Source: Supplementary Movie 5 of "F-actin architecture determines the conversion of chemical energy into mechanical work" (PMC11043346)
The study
The authors seal purified actin, skeletal muscle myosin II and actin-binding proteins in water-in-oil droplets lined with lipid. There are no cells. They ask how the arrangement of actin filaments affects the mechanical work done by myosin and the ATP it uses.

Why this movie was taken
It compares actin crosslinkers. Columns, left to right: no crosslinker, 1 µM fascin (bundles filaments with the same polarity), 1 µM fimbrin (bundles filaments of mixed polarity), 0.7 µM α-actinin (a longer crosslinker). All have 6 µM actin and 50 nM myosin. Top row: actin (red) and myosin (green; overlap looks yellow). Bottom row: NADH fluorescence (white) from a coupled enzyme assay, in which one NADH is oxidised and stops fluorescing for each ADP turned back into ATP. The printed clock runs from 0 to 20 min; 21 frames, about 1 min apart. Warming to 25 °C starts the reaction. Scale bars 10 µm.

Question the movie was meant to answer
How do the actin network, the myosin and the NADH signal behave over time in each condition, and do the conditions differ?

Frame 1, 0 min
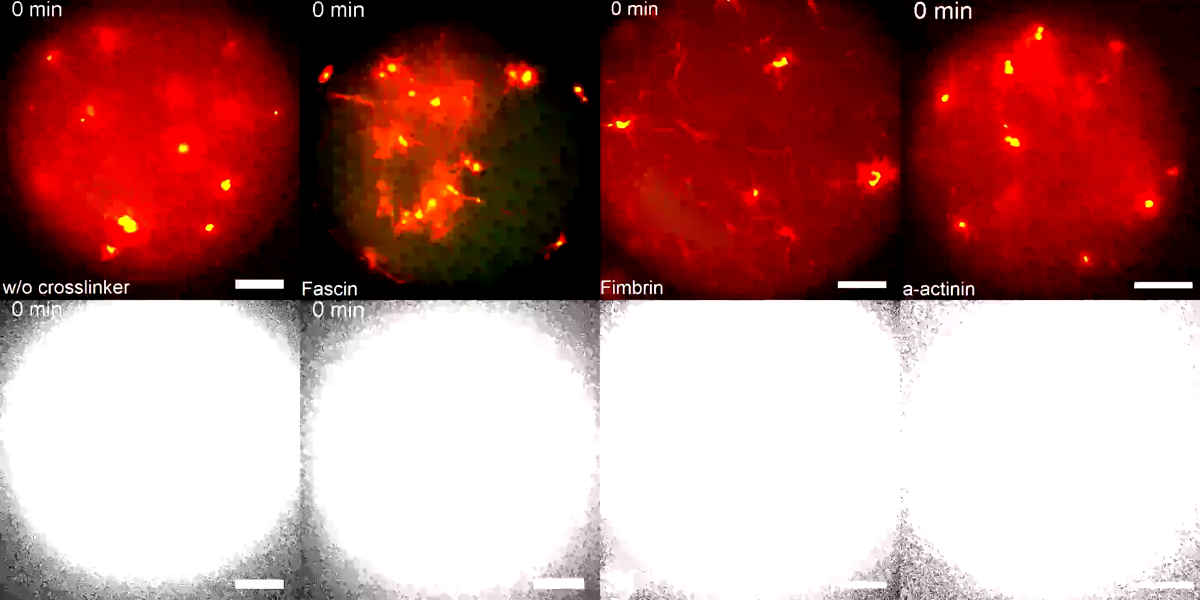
Each droplet is a minimal contractile system: actin filaments provide tracks, and skeletal muscle myosin II, which assembles into multi-headed thick filaments, spends ATP to pull on them. Sliding tightens a network only if the filaments are mechanically connected, so the crosslinker should set how force is transmitted, and filament polarity and spacing may also alter how myosin cycles. The coupled assay turns ADP back into ATP at the cost of one NADH, so ATP use should appear as NADH loss while the ATP supply is maintained.

At 0 min the droplets already differ. Without crosslinker and with α-actinin, actin fills the droplet as a diffuse haze, with myosin concentrated in a few actin-rich foci. Fimbrin adds thin, curved bundles, some joined to myosin foci. With fascin, actin is gathered into a patchy, spiky network studded with myosin, leaving much of the droplet actin-poor. In the study's myosin-free fascin droplet, long bundles stay spread throughout, so motors have probably already pulled this network together before the first frame. Myosin foci probably represent clustered thick filaments.

NADH is abundant in all four droplets, but its signal is saturated on this display, so starting levels cannot be compared and early consumption could go unseen.

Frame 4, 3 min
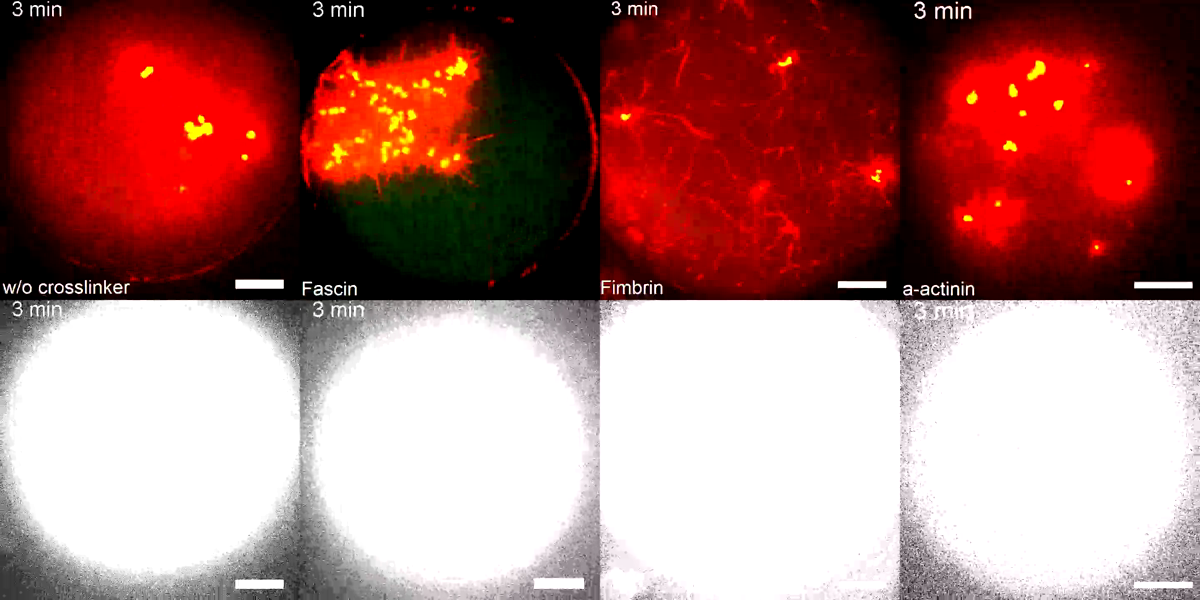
Myosin is now gathering actin in three droplets, on a scale that depends on the crosslinker. With fascin, the patchy network condenses into one dense mass against one side. A lobe still joined by a thin bridge at 2 min is absorbed by 3 min, so the bundles carry tension across the network. Myosin foci multiply within the mass, probably by recruitment, though compaction or a focus shift could contribute. The faint myosin-channel haze elsewhere may be unbound motor or background fluorescence.

α-Actinin's haze splits into separate clumps around myosin foci, suggesting local contraction with weak links between clumps. Without crosslinker, actin drifts into one diffuse zone around larger foci; myosin filaments can themselves link actin. Fimbrin's bundles become more distinct, as they also do in the study's myosin-free fimbrin droplet, so crosslinking alone can explain this. One small focus vanishes by 2 min, leaving an actin clump; the other three shift by only about 1 µm: the network may resist sliding, or opposed pulls may balance.

NADH remains saturated in every droplet's interior. The saturated area retreats most at the α-actinin droplet's edge, compatible with early consumption or bleaching, so ATP use cannot yet be ranked.

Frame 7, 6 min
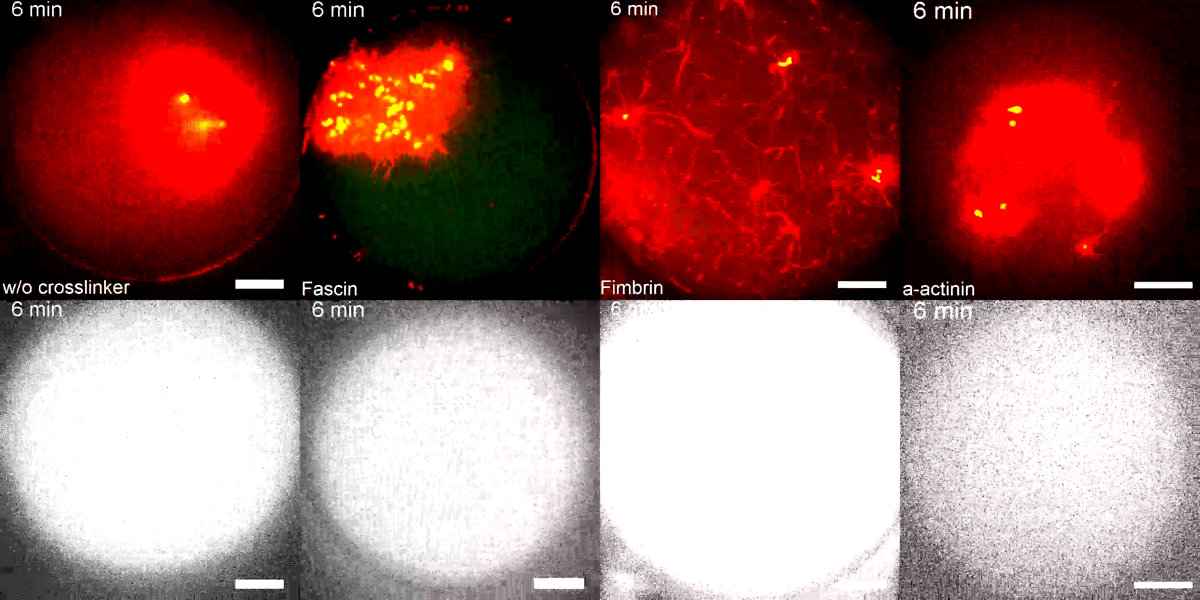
ATP use is becoming readable: NADH fluorescence drops below saturation first with α-actinin (5 to 6 min), then with fascin at 6 min. Without crosslinker only the margin has dimmed and the centre is still saturated, while fimbrin's interior has not changed. The loss is spread through the droplet rather than confined to actomyosin, as expected if small molecules mix by diffusion within seconds. Unknown starting levels, droplet thickness and bleaching still prevent a ranking of rates.

α-Actinin's clumps merge into one horseshoe-shaped mass, so the links between them were stronger than I suggested, or re-formed. Fewer, separated myosin foci remain, through fusion or loss from focus. Without crosslinker, actin gathers into a rounder, denser zone, and at 5 min most compact foci give way to a diffuse central myosin cluster. In larger droplets of uncrosslinked actomyosin, no macroscopic contraction was seen (PMC3388086), so droplet size or myosin assembly may matter here.

Fascin's mass keeps contracting, from about 800 to 640 µm² since 3 min, while the droplet outline barely changes; short bundles project from its edge. Its motors are therefore still doing visible work as NADH falls. Fimbrin's bundles sharpen while its remaining foci stay put, consistent with resisted or balanced pulling.

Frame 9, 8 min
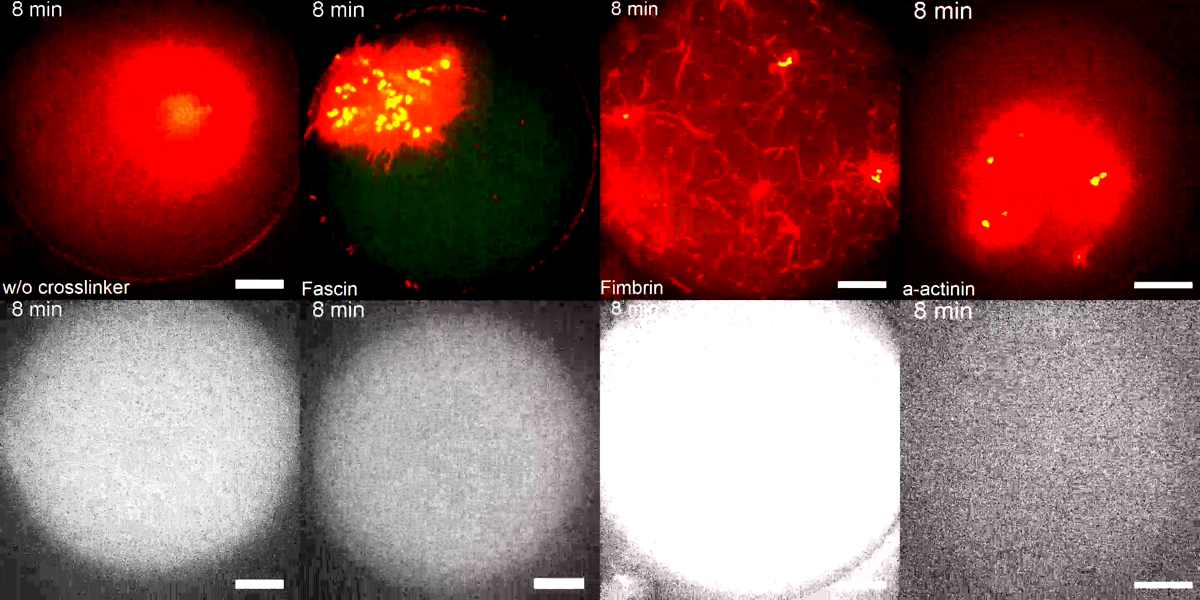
The motors keep spending ATP while contraction slows. Fascin's mass shrinks by about another tenth, to roughly 575 µm², in an almost unchanged droplet outline, as its NADH fluorescence drops well below saturation by 7 min and further by 8 min. Motors there are thus still compacting the network, so this loss cannot be assigned to a stalled one. NADH also falls without crosslinker from 7 min. With α-actinin it falls steeply, though the droplet's centre is still about 1.4 times as bright as its surroundings. Fimbrin's interior stays saturated, retreating only slightly at the edge; slower ATP use or more starting NADH could explain this.

α-Actinin's horseshoe contracts as a connected unit: its far side draws in and the notch narrows. A pair of foci appears on one arm at 7 min, perhaps by clustering or entry into focus. Without crosslinker, the last separate focus joins or leaves the diffuse central cluster by 8 min, inside rounder actin, suggesting inward transport and merging. Fimbrin's bundles hold their positions, but one of its foci is shrinking in place.

If this is the usual pyruvate kinase–lactate dehydrogenase assay, NADH exhaustion would end the readout, not necessarily the ATP supply.

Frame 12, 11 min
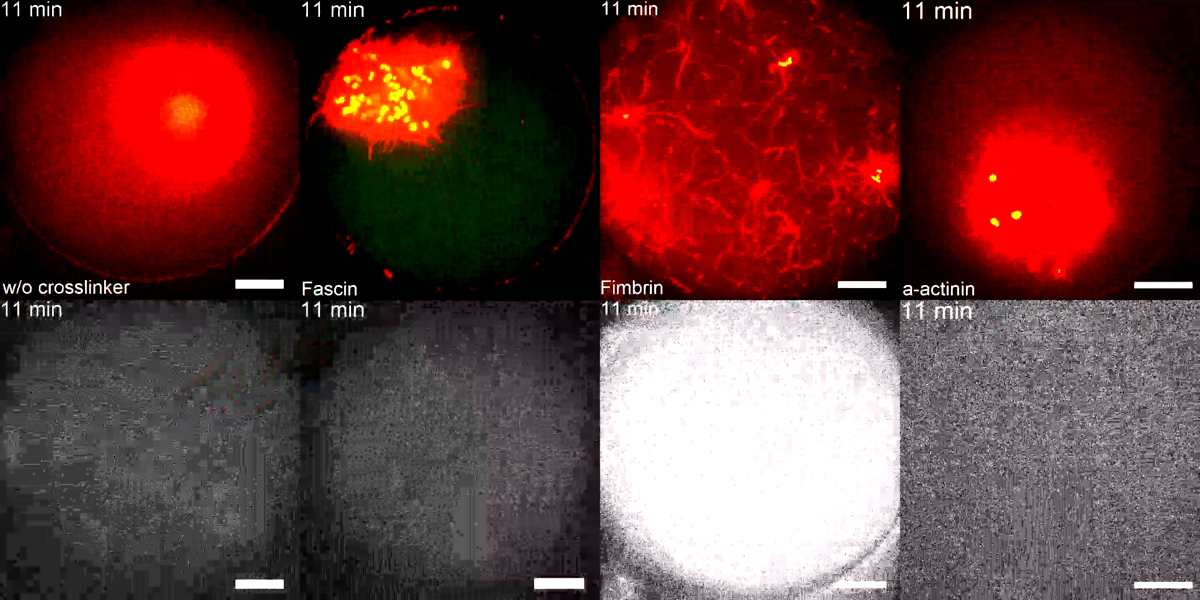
NADH has fallen far in three droplets, while fimbrin's has only begun to show a clear loss. With α-actinin the signal is almost flat with its surroundings. Without crosslinker it drops steeply from bright at 8 min and catches up with the already dimmer fascin droplet; both are still about three times brighter than outside. The uncrosslinked actin zone had drawn in earlier but keeps the same area from 8 to 11 min, about 1,500 µm², with a rounder myosin centre. Motors there therefore go on using ATP after visible contraction has ended. Fimbrin's saturated area shrinks inward and becomes speckled, consistent with slower turnover, though a larger starting supply remains possible.

α-Actinin's horseshoe closes into a compact, rounded mass with three foci grouped on one side; the opposite arm's pair is gone, perhaps carried inward or out of focus. Part of this reshaping may follow the loss of its NADH signal, since no frames fall between 8 and 11 min. Remaining ATP probably powers myosin, although elastic or surface-tension-like relaxation could contribute. Fascin's mass shrinks by only about 9% over these three minutes, so its contraction is slowing, and fimbrin's bundles never visibly collapsed.

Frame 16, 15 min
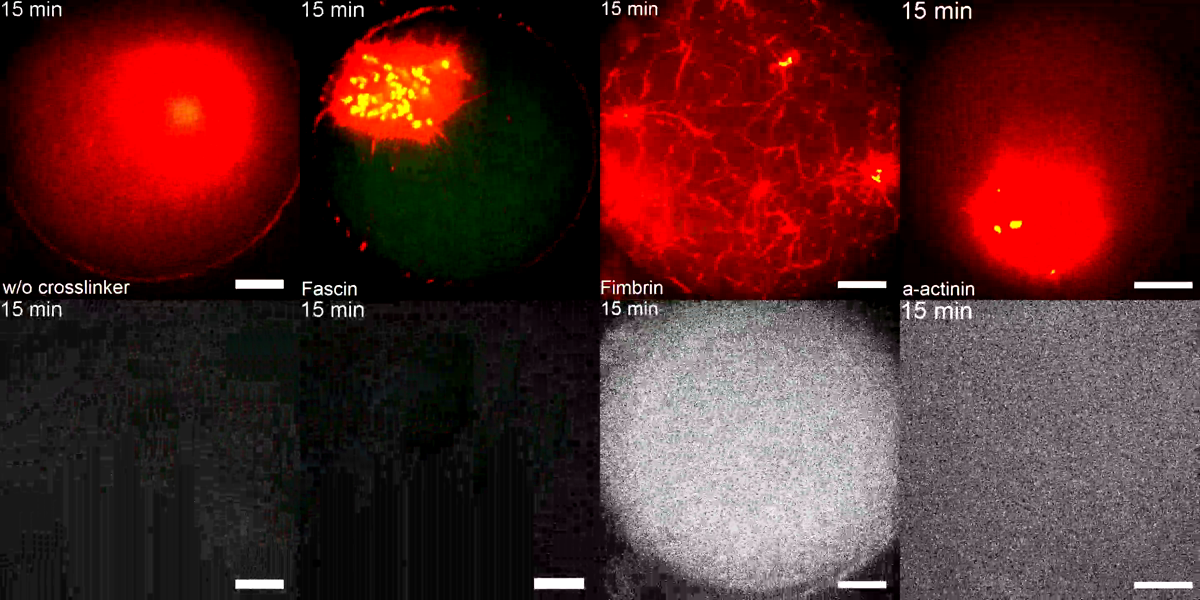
Fimbrin's droplet is now clearly spending ATP although its network does no visible large-scale work. Its NADH leaves saturation across most of the interior by 13 min and is grey by 15 min, yet still well above the surroundings. Bundles and the two largest myosin sites keep their positions, while a third focus, which had been shrinking, is lost by 12 min through dispersal, bleaching or focus. The motors are therefore probably cycling against resisted or balanced loads. The study's myosin-free fimbrin droplet stays near saturation for 20 min, so bleaching and actin turnover probably add little if display scales are similar. Fimbrin's droplet dims several minutes after the others, consistent with slower ATP use, but a larger starting NADH pool would produce the same delay.

The other three droplets reach background, without crosslinker by 13 min and fascin by 15 min, so their NADH no longer reports whether myosin is active. α-Actinin's mass still shrinks by roughly a tenth: two of its three foci draw together, and the third shrinks to almost nothing, perhaps dispersing or leaving focus. This suggests that some ATP remains, though passive relaxation is possible. Fascin's mass shrinks no more than the droplet's imaged outline, and the uncrosslinked actin zone barely changes, so both appear to have stopped contracting.

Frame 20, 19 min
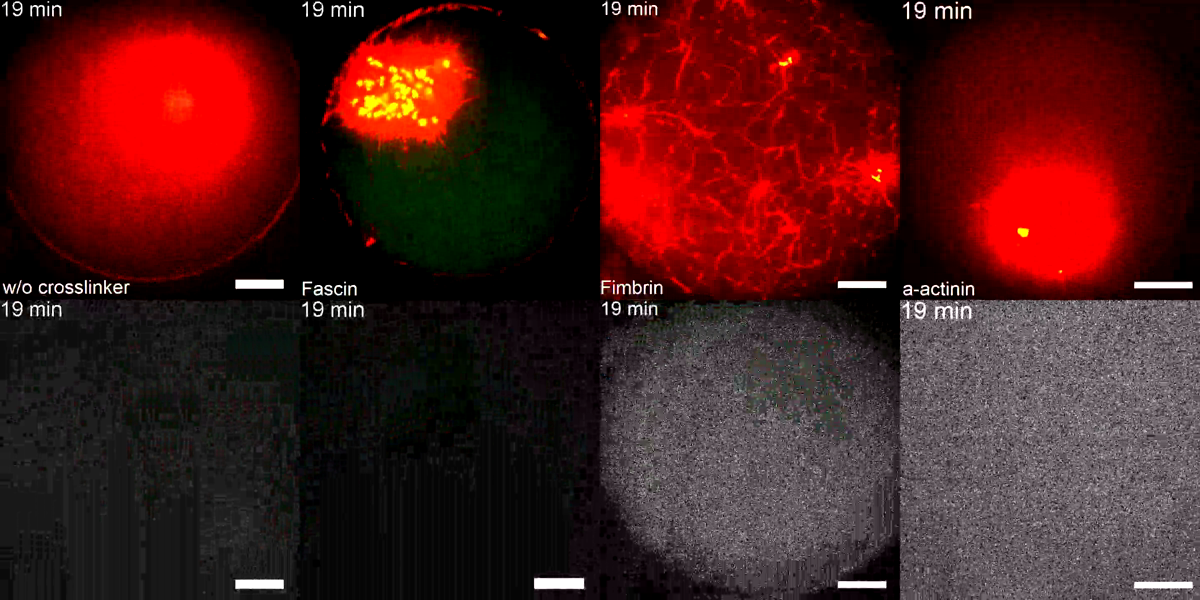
Fimbrin's motors keep drawing on the ATP supply while their network holds still. NADH falls from bright grey at 15 min to dim grey at 19 min, still clearly above the surroundings, while bundles and the remaining myosin foci stay within about 1 µm. The darker patch inside is probably compression, not local depletion. The fall is nearly constant from 13 min, as expected if the motors rather than the remaining NADH set the pace, and is about half as steep on the display as the uncrosslinked droplet's between 8 and 11 min. That droplet went from just below saturation to near background in about 5 min, and α-actinin's in about the same; fimbrin's has been falling for 7 min. A larger starting pool would delay the fall but not flatten it, so slower ATP turnover is the better explanation if display scales are similar.

The smaller of α-actinin's two neighbouring foci is lost by 19 min, but the larger does not grow, so loss from focus is more likely than merging; the actin mass rounds slightly, through residual motor activity or passive relaxation. The uncrosslinked myosin centre fades, through dispersal, bleaching or focus change, and its actin zone widens by a few per cent rather than tightening. Fascin's mass remains essentially stalled.

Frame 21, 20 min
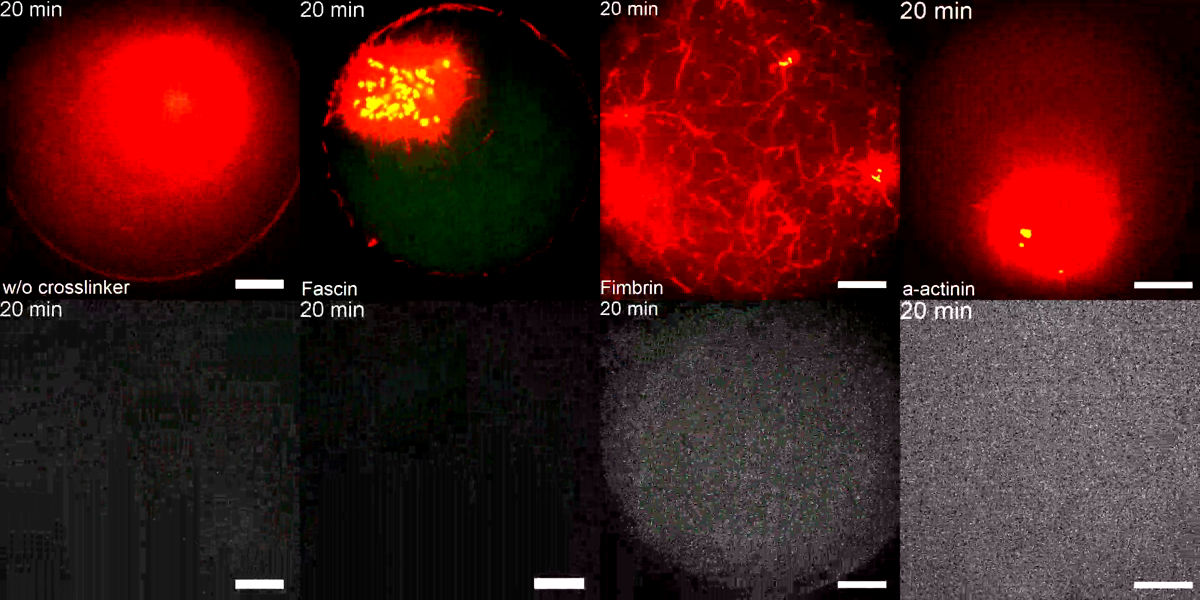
Fimbrin's droplet is still losing NADH at the end of the movie, dimming further from 19 to 20 min but remaining distinguishable from its surroundings, while its bundles and remaining myosin foci stay in place. Its motors probably still spend ATP without net contraction, with bleaching a possible minor contributor.

α-Actinin's single focus again has a small neighbour, now on a different side and about 2 µm away, so either the earlier partner has moved and returned to focus or another focus has come into view. The actin mass barely changes, as does fascin's stalled mass. The uncrosslinked zone is about a tenth wider in area than at 11 min, and its myosin centre is fainter: it may be loosening slightly, perhaps as ATP runs low, though a focus shift could do this.

Over 20 min, α-actinin gives the most complete gathering of separate clumps, fascin a fast collapse that keeps tightening until about 11 min, no crosslinker an early diffuse concentration, and fimbrin a nearly static bundled network. NADH loss therefore does not track visible contraction. Fimbrin's NADH lasts longest and falls most gradually, but α-actinin's brighter, noisier background suggests unequal display scales, so true ATP rates need calibrated curves.

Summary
Myosin filaments spend ATP to pull on actin, and the crosslinker shapes how that force reorganises the network. At 0 min, fascin's actin is already a patchy network, probably contracted before the first frame; the other droplets hold diffuse actin with scattered myosin foci, plus bundles with fimbrin. Fascin's network collapses into one myosin-studded mass by 3 min, shrinks by about another third by 11 min, then stalls. α-Actinin's haze breaks into clumps by 3 min, joins into a horseshoe by 6 min, closes by 11 min and tightens slightly afterwards. Without crosslinker, actin gathers by 6 min into a diffuse zone around central myosin, probably because myosin itself links filaments, and stops shrinking by 8 min. Fimbrin's bundles sharpen, which crosslinking alone can do, while its main myosin foci stay put and two smaller ones fade, probably under resisted or balanced pulling. NADH leaves saturation at about 5 to 6 min with α-actinin, 6 min with fascin and 7 min without crosslinker, reaching background by about 11, 15 and 13 min. Fimbrin's falls gradually from about 11 to 12 min and remains detectable at 20 min. ATP use therefore seems to continue without visible contraction.

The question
The movie answers partly. The conditions clearly differ in architecture and contraction: frames at 0, 3, 6 and 11 min show fascin's early collapse and slower tightening, α-actinin's gradual gathering, the loose concentration without crosslinker, and fimbrin's nearly static bundles. NADH loss also differs: at 11 min only fimbrin's droplet remains bright, and its later fall is about half as steep on the display as that without crosslinker, which favours slower ATP turnover. In the companion movie with the same conditions, fimbrin's NADH again falls most slowly while its foci stay put. NADH loss does not track visible contraction. Myosin-free droplets in the study lose little visible NADH over 20 min, so myosin is probably the main consumer. The frames do not establish ATP rates, because early signal is saturated, starting amounts and display scales may differ, and one droplet per condition is shown.

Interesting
1. α-Actinin's mass still tightens by about a tenth and its foci rearrange from 11 to 20 min, after its visible NADH is gone, while the uncrosslinked actin zone widens by a similar amount. Remaining ATP may power the tightening, or the network may relax passively. I am confident of α-actinin's reshaping, less so of the small widening, and not of their cause. Independent ATP measurement, or stopping myosin at 11 min, would test this.

2. Without crosslinker, compact myosin foci give way to one diffuse centre by 8 min that fades by 20 min, whereas foci stay sharp with fascin and α-actinin. Crosslinked actin may hold myosin clusters together. Confidence is low, since compact foci persist without crosslinker in the companion movie and focus or bleaching could mimic this; volume imaging with bleaching controls would help.

3. A thin actin rim follows parts of the droplet edge without crosslinker and with fascin from 2 to 20 min. Some filaments may attach to or be trapped at the lipid layer, resisting inward transport. The study's actin-only droplet has a similar rim, so myosin is not needed to form it. Confidence is low to moderate, since edge optics could contribute; a lipid co-label, changed lipid charge and soluble-dye control would test it.

